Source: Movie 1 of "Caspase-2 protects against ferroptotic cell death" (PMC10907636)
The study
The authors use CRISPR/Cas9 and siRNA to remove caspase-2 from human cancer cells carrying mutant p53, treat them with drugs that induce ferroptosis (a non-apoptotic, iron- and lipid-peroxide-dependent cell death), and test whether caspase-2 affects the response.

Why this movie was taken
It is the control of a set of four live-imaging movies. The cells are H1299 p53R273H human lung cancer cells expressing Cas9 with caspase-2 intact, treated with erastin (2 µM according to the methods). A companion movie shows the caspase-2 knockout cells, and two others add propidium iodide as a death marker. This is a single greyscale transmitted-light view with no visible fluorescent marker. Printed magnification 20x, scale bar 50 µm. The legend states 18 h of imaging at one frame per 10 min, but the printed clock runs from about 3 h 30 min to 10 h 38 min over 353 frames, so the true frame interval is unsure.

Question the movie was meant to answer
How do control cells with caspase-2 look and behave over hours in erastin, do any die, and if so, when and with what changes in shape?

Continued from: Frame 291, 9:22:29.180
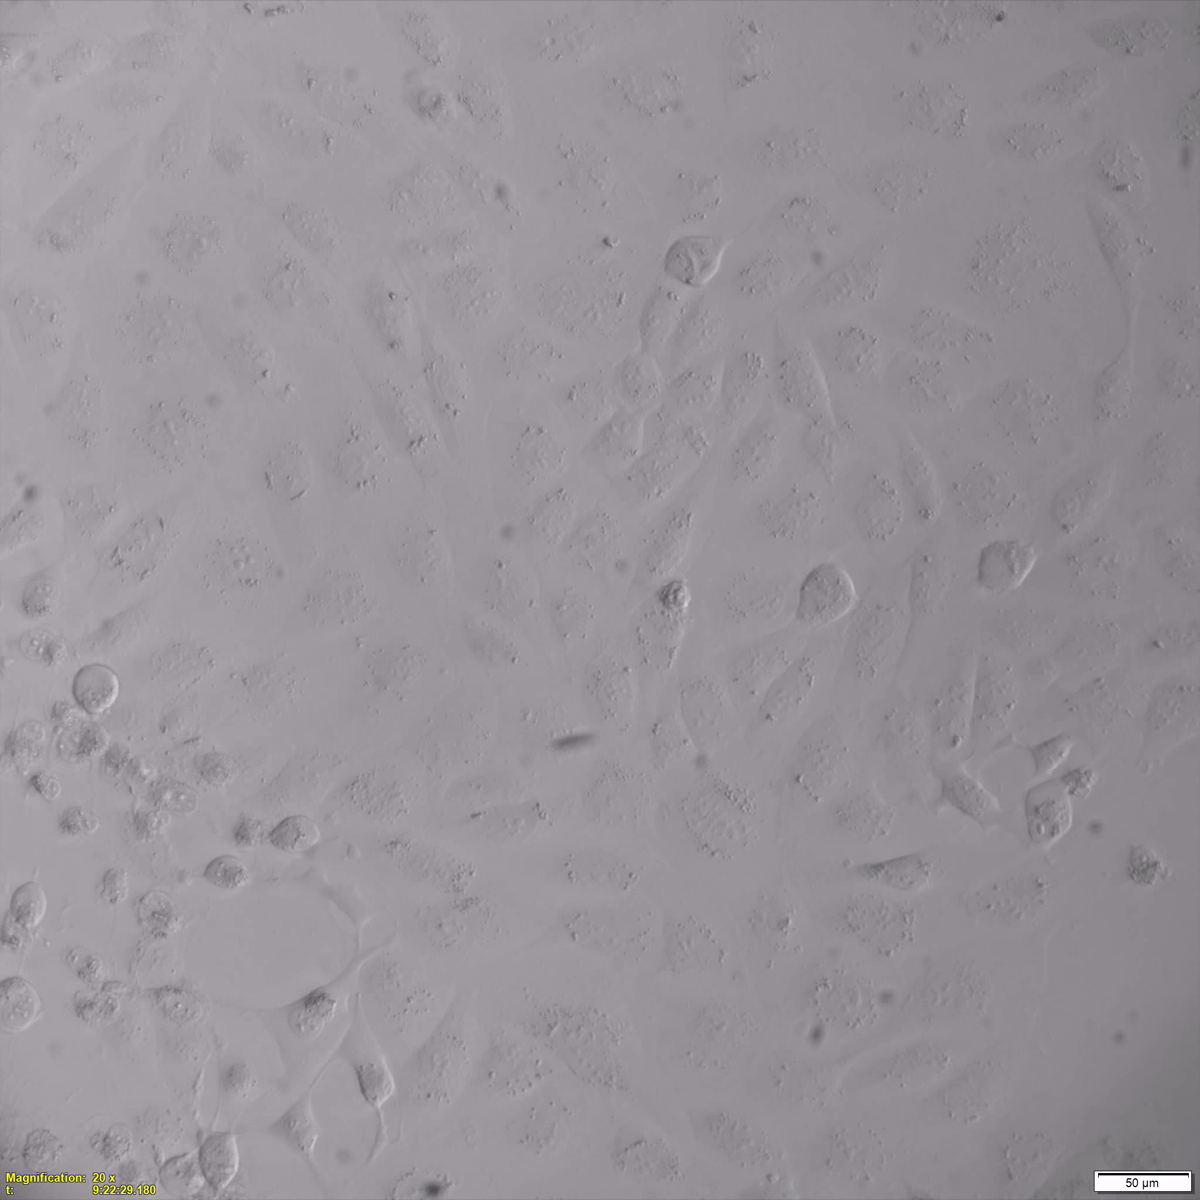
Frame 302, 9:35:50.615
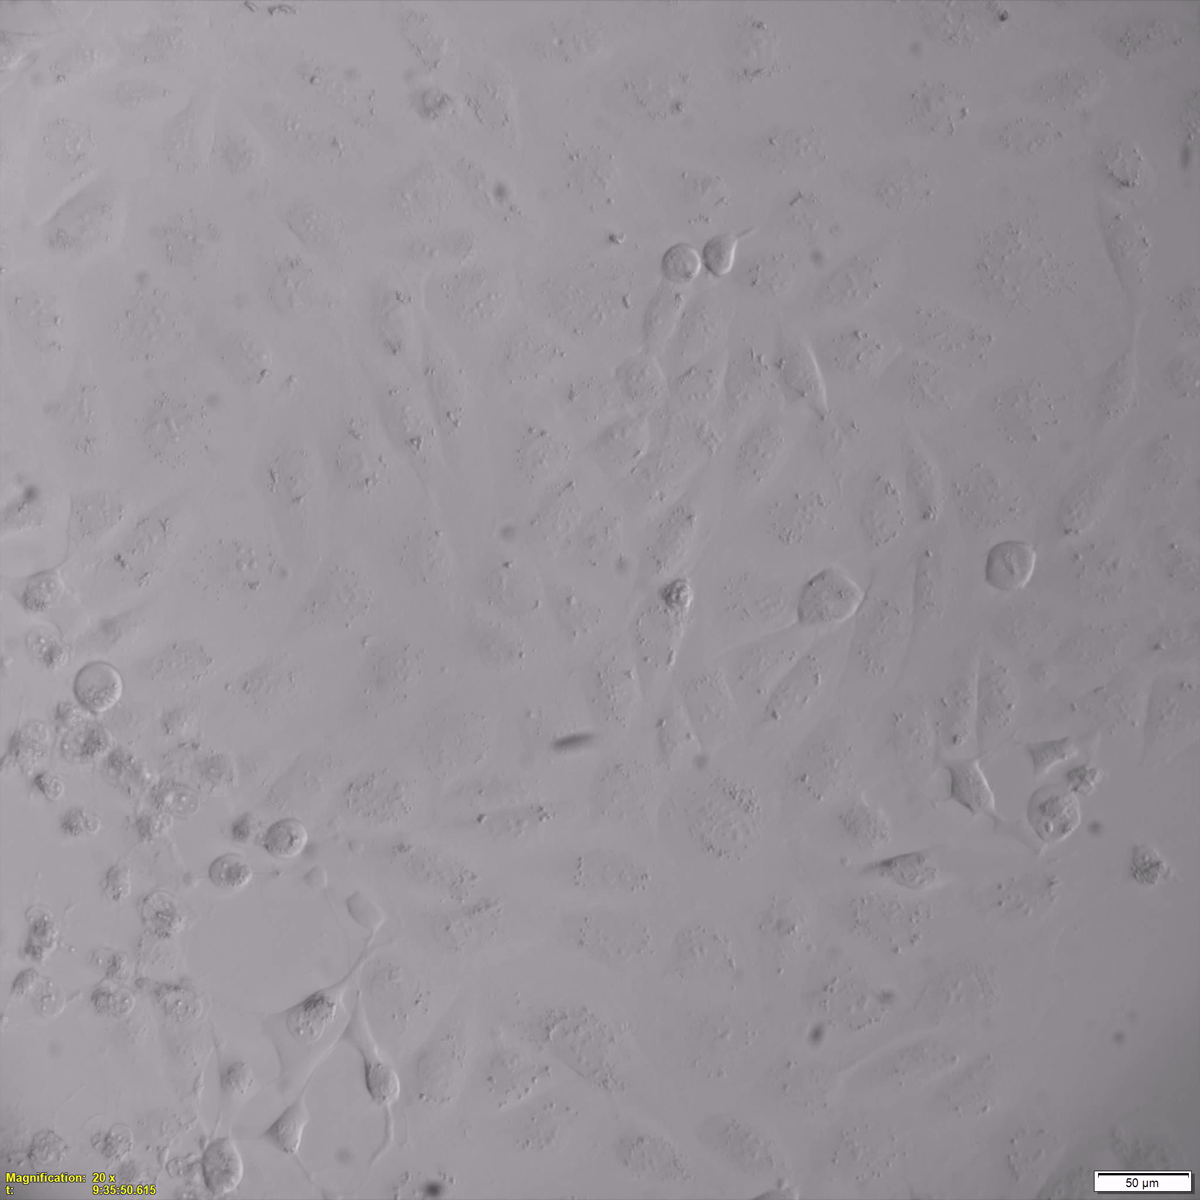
Probable ferroptotic death continues at the lower left, where two more cells fail within about 13 minutes. The shortened spindle at the far left roughens into a narrow granular body early on. The large rounded cell below it keeps a smooth envelope until late, then abruptly loses it and leaves smaller granular remains, again fitting membrane failure after swelling. The smooth sphere above the cluster has still not collapsed, so rounding gives warning without setting a fixed time. The right-end pear-shaped cell now rounds into a sphere, and thin cytoplasm along the gap retracts into a small flap.

At the sparse edge, one compact cell becomes a sphere with a broad clear envelope around its granules, so it is swelling, while its neighbours stay angular. The second focus advances toward likely death, though no rupture is seen there.

The barred upper-centre cell cleaves into two daughters, confirming mitosis even this late in erastin. The cell at the right rounds further with its bar still clear, so it is in metaphase. The central cell becomes angular around a distinct bar at about 9:31 and loses that bar at the end, which suggests it is entering anaphase.

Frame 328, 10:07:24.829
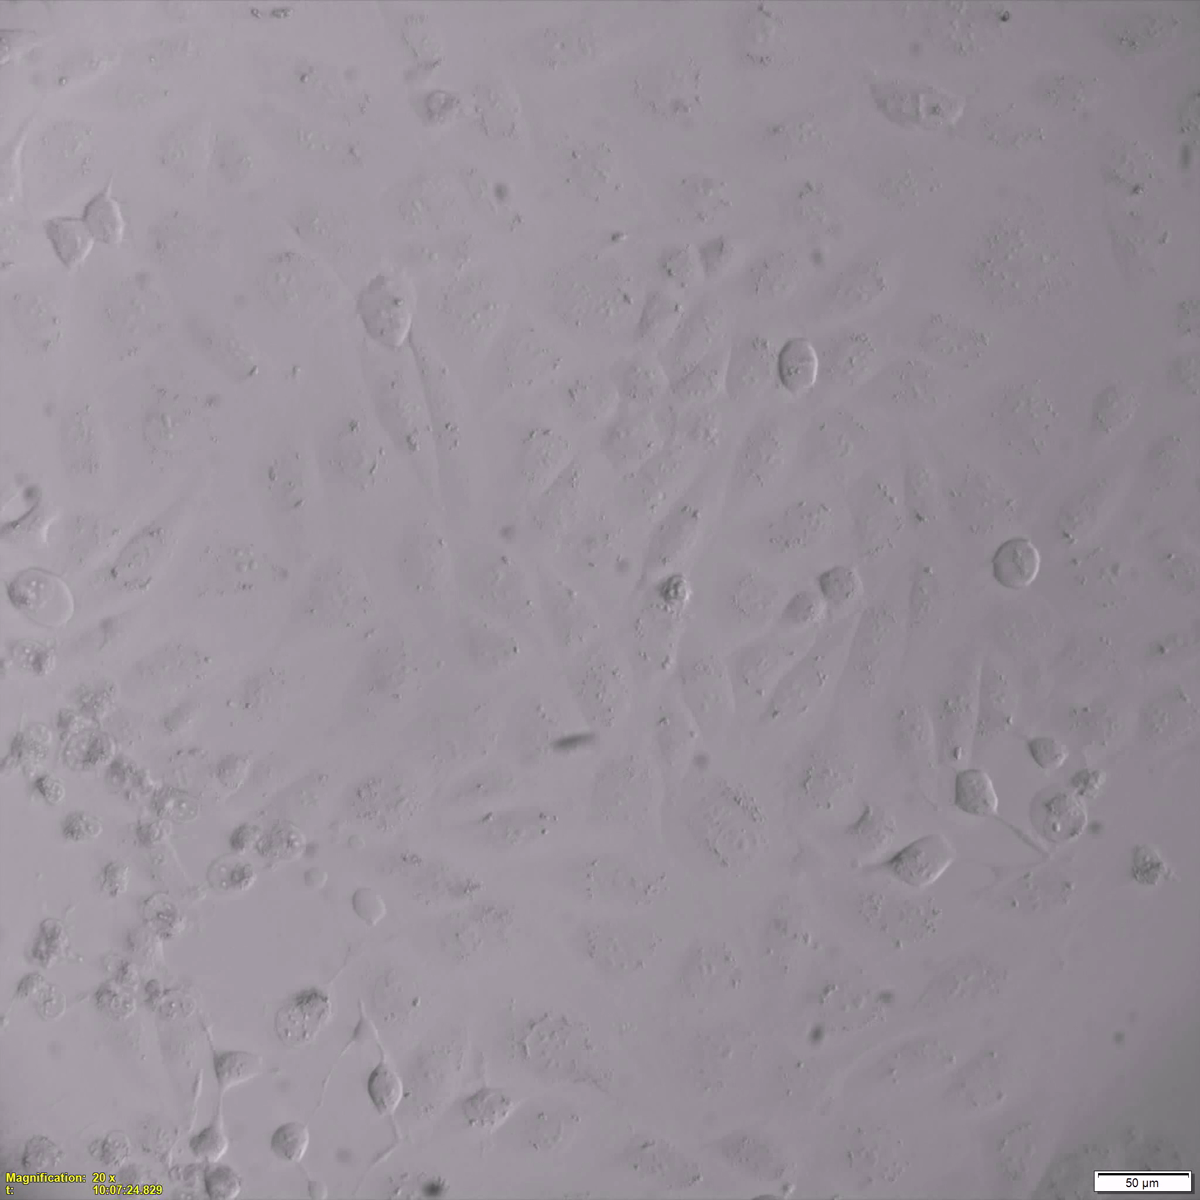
Probable ferroptotic death claims three more cells at the lower left. The smooth sphere above the cluster and the right-end sphere hold for about 15 minutes, then both turn granular within about two minutes of each other; they are not touching, so this may be coincidence. The spread cell below the gap swells while still attached, its clear envelope widening around a granular mass before vanishing within minutes. Full rounding is therefore not required before osmotic swelling and probable rupture. Its connecting thread disappears, leaving the flap as an isolated smooth body, probably a cytoplasmic fragment. A cell at the left edge balloons but keeps its envelope, while cells along the bottom contract.

At the sparse edge, the swollen sphere keeps its envelope and three angular neighbours become more compact, but none collapses.

Mitosis persists beside this damage. The central cell cleaves early, by about 9:41, and at the bottom edge a contracted cell among the remnants divides into two round daughters at about 9:50. An upper-left cell also divides, another there thickens around an irregular bar, and the thickened upper-right spindle becomes an oval with a metaphase-like bar. The round cell at the right keeps its bar but does not divide, so its metaphase is prolonged.

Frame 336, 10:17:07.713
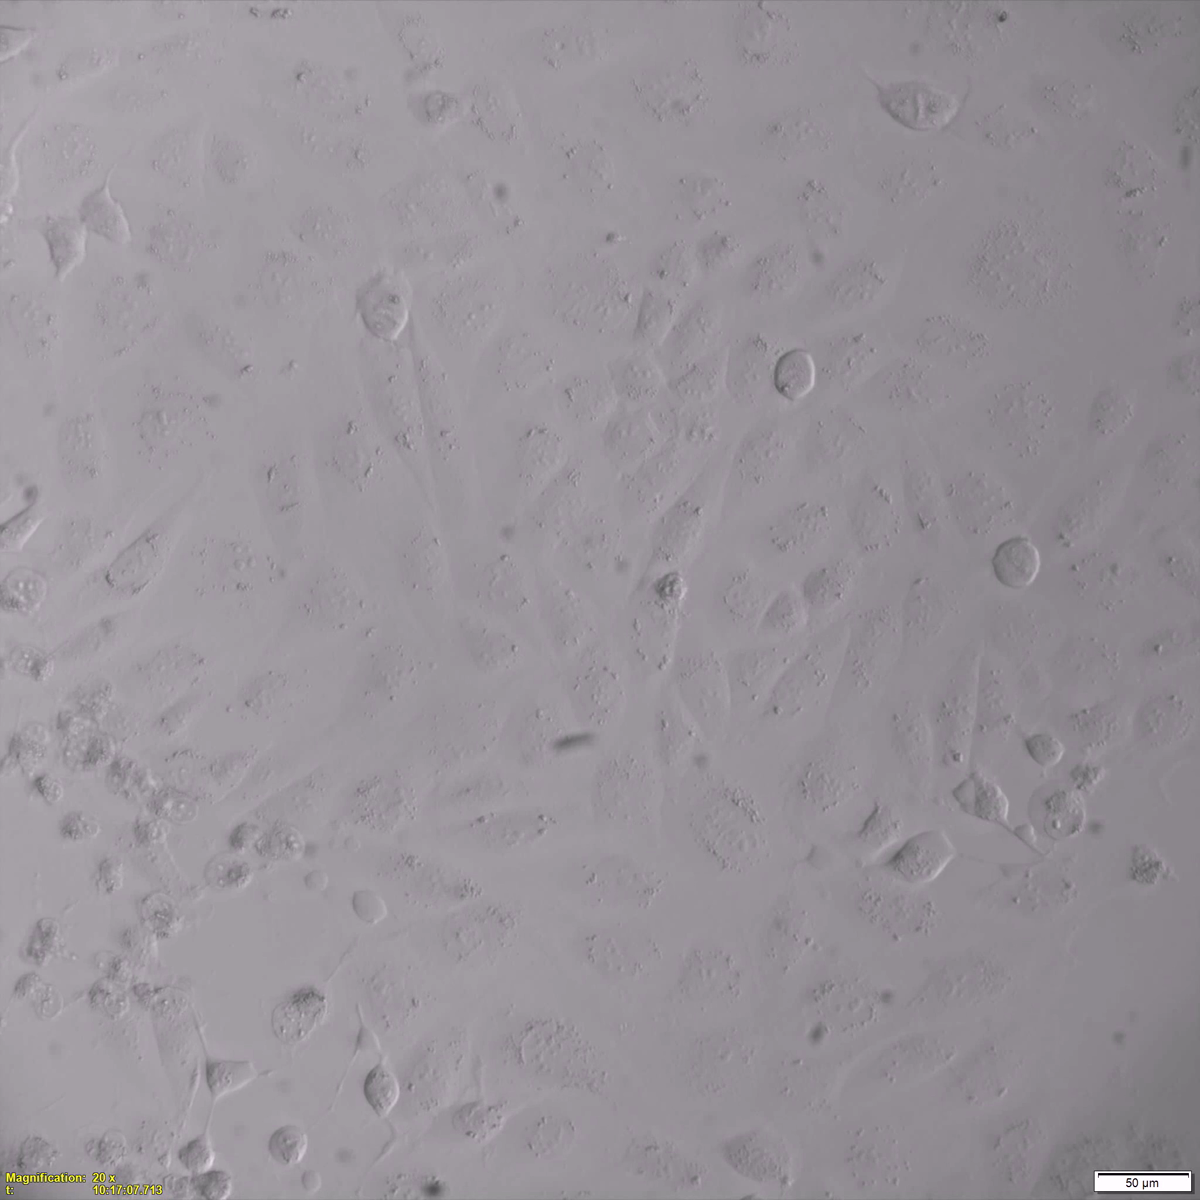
Probable ferroptotic death takes one more cell, and injury at the sparse edge becomes clearer. The ballooned cell at the left edge loses its wide clear envelope within about a minute and shrinks to a small granular body, again fitting osmotic swelling followed by membrane failure. Along the bottom, the smooth tethered cell withdraws its process and becomes a sphere with a granular centre, so it is probably next at risk.

At the sparse edge, the tailed cell is smooth for the first few minutes, then turns granular and angular. A small round bulge forms near the end of its tail, and from about 10:15 a second clear lobe rises beside its body. Such blebs form where the cortex tears or detaches from the membrane, so the cell is probably injured, but it has not collapsed. Its small neighbour rounds further, and the swollen sphere beside it is unchanged.

The central and upper-left daughters flatten and respread, so adhesion still works away from the damage. The round cell at the right shows its bar for most of the interval, which supports mitosis, but neither it nor the oval cell, whose own bar fades, cleaves. The upper-right spindle thickens, through mitotic entry or retraction.

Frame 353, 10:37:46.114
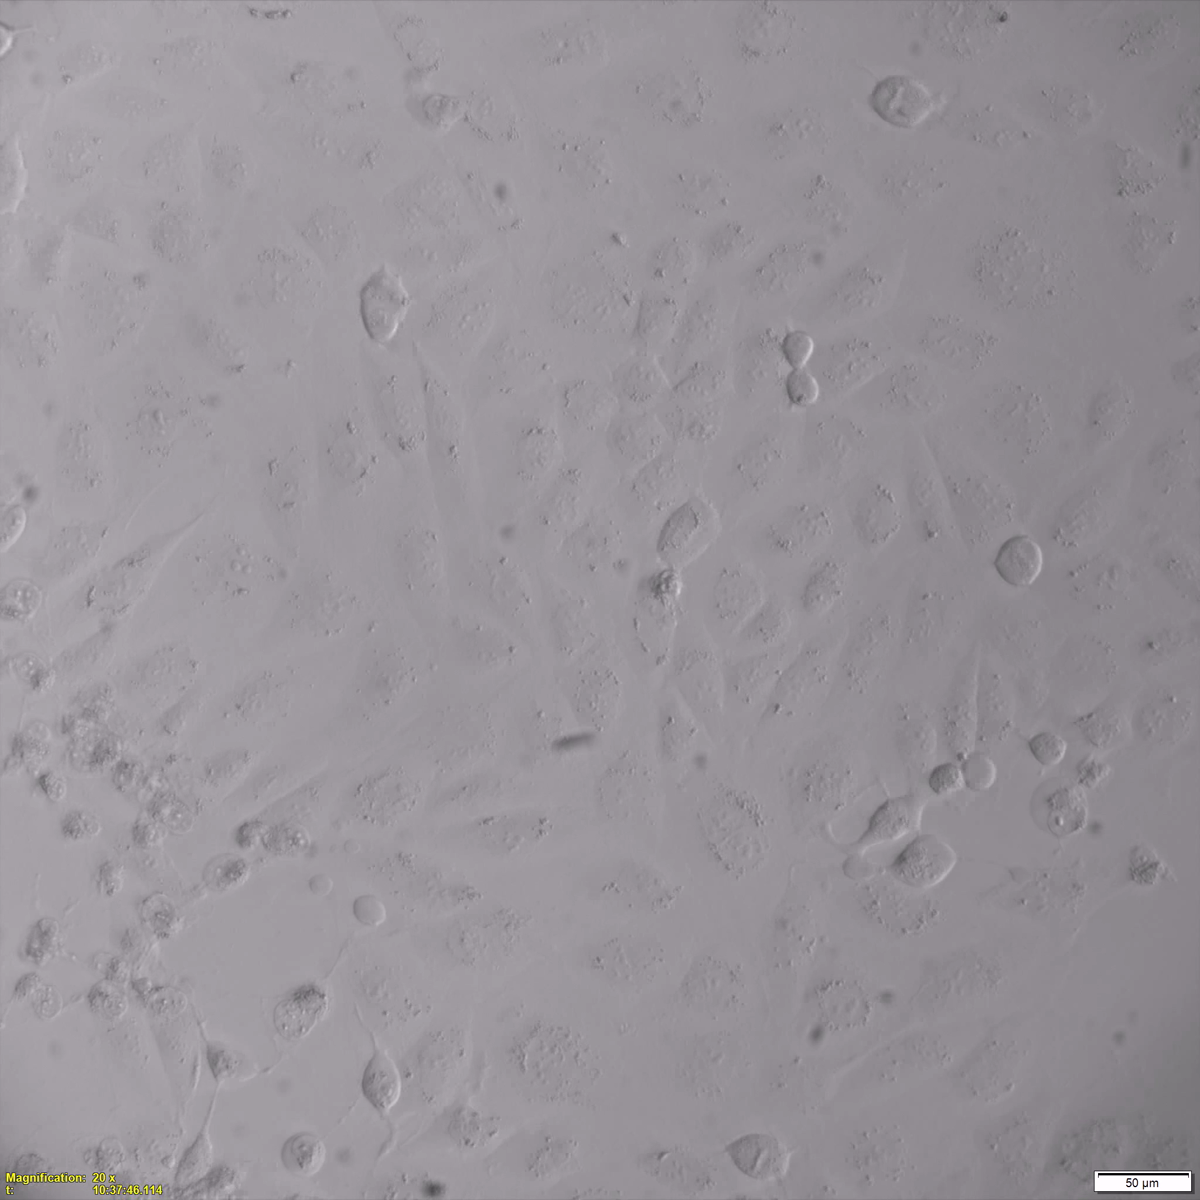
Probable injury at the sparse edge now takes a different form: the tailed granular cell blebs violently. For about 20 minutes round clear lobes rise and vanish on different sides of its body, several changing within a minute or two, until it loses its tail at about 10:31 and hops about as a dark granular body with one smooth lobe beside it. This is neither cytokinesis nor the single broad envelope of the earlier deaths. Repeated blebbing needs a contractile cortex and is typical of apoptosis, where caspases cleave ROCK1 (PMC8087448), but ferroptotic cells also bleb before they balloon (PMC10987646), so the mode stays open. The swollen sphere beside it still keeps its envelope, and its left-hand neighbour extends broad clear margins. At the lower left, the granular sphere swells slightly but persists.

Mitosis continues to the end. The oval cell furrows within minutes into two round daughters that stay paired. The round cell at the right still shows an irregular bar and remains undivided about 80 minutes after the bar first appeared. The upper-right spindle rounds, and a central cell quickly shortens into an oval with a bar-like mass, probably entering mitosis. The upper-left daughters finish flattening.

With caspase-2 intact, probable deaths thus remain staggered and local, while most cells stay spread.

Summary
H1299 cells normally import cystine through system xc⁻ to make glutathione, which GPX4 uses to detoxify membrane lipid peroxides. Erastin blocks this import, and in other work peroxidation then spreads until membranes fail. Here most of the layer tolerated the drug: throughout the clock from 3:30 to 10:38, cells stayed spread and many divided. The first probable deaths came early, in a small patch at the left: one contracted cell swelled and lost its clear envelope by 5:16, and a second collapsed at about 5:35. From about 6:28 neighbours there rounded and failed one after another, usually leaving granular remnants within minutes. Several, including the largest sphere at 6:40, first raised a clear envelope around their granules, suggesting water entry and membrane rupture. At the sparse edge two cells collapsed, by about 6:37 and 7:31; a second group retracted from about 8:30, and one of its cells swelled without rupturing while another blebbed from about 10:15. At 10:38 most cells were still spread and some were dividing, so the damage remained patchy, probably through unequal antioxidant reserve or local spread.

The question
This movie answers the question partly. Control cells with caspase-2 mostly stay flat, motile and dividing, but a minority, roughly two dozen in this field, probably die between about 5:15 and 10:16. They retract, round, become granular and collapse, with visible ballooning in only some. The frames at 3:30 show the living layer, 5:22 and 5:41 the first remnants, 7:29 and 9:04 remnants beside rounded cells, and 10:38 the local extent. The shapes fit ferroptosis, but there is no death marker, lipid-peroxide probe, untreated control or ferrostatin-1 rescue here, and clock time may not equal time in drug. The role of caspase-2 needs the knockout movies: in the companion propidium iodide pair, red signal stays below 1% of the field in control cells but reaches about 20% in knockout cells by 17 h, if the two were displayed alike.

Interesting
First, probable deaths cluster, and failure moves outward from the first one to cells about 100–145 µm away over five hours. That is roughly 0.3 µm per minute, far slower than the 5.5 µm per minute of published ferroptotic trigger waves (PMC11639682), so a fast wave does not explain it. Slow local spread, or shared vulnerability from low density or relatedness, remains possible. I am confident of the clustering, not of spread: the sparse-edge cells died far from the cluster. Tracking death times against shuffled positions, with C11-BODIPY and varied plating density, would test this.

Second, cells divide throughout, and some divisions are multipolar. One cell formed four lobes (5:32), and another held a three-armed plate for over an hour before cleaving into three lobes (7:50); an earlier cell with a three-armed plate left two daughters and a small lobe (4:28). Erastin may not be the cause, since p53-defective cells do this elsewhere. Because extra centrosomes can activate caspase-2 through the PIDDosome (PMC5287111), I would compare knockout and untreated cells using H2B and centrin reporters. Confidence is high for the first two, moderate for the third.

Third, rounded cells collapse after widely varying delays, granularity can precede ballooning, and one late cell blebbed vigorously instead. Rounding may reflect adhesion loss before membrane failure, and the blebbing cell may be dying by another route. I am fairly sure of the variation, less of its cause; propidium iodide with calcium, caspase-3 and lipid-peroxide reporters, plus osmoprotectants, would order the steps.

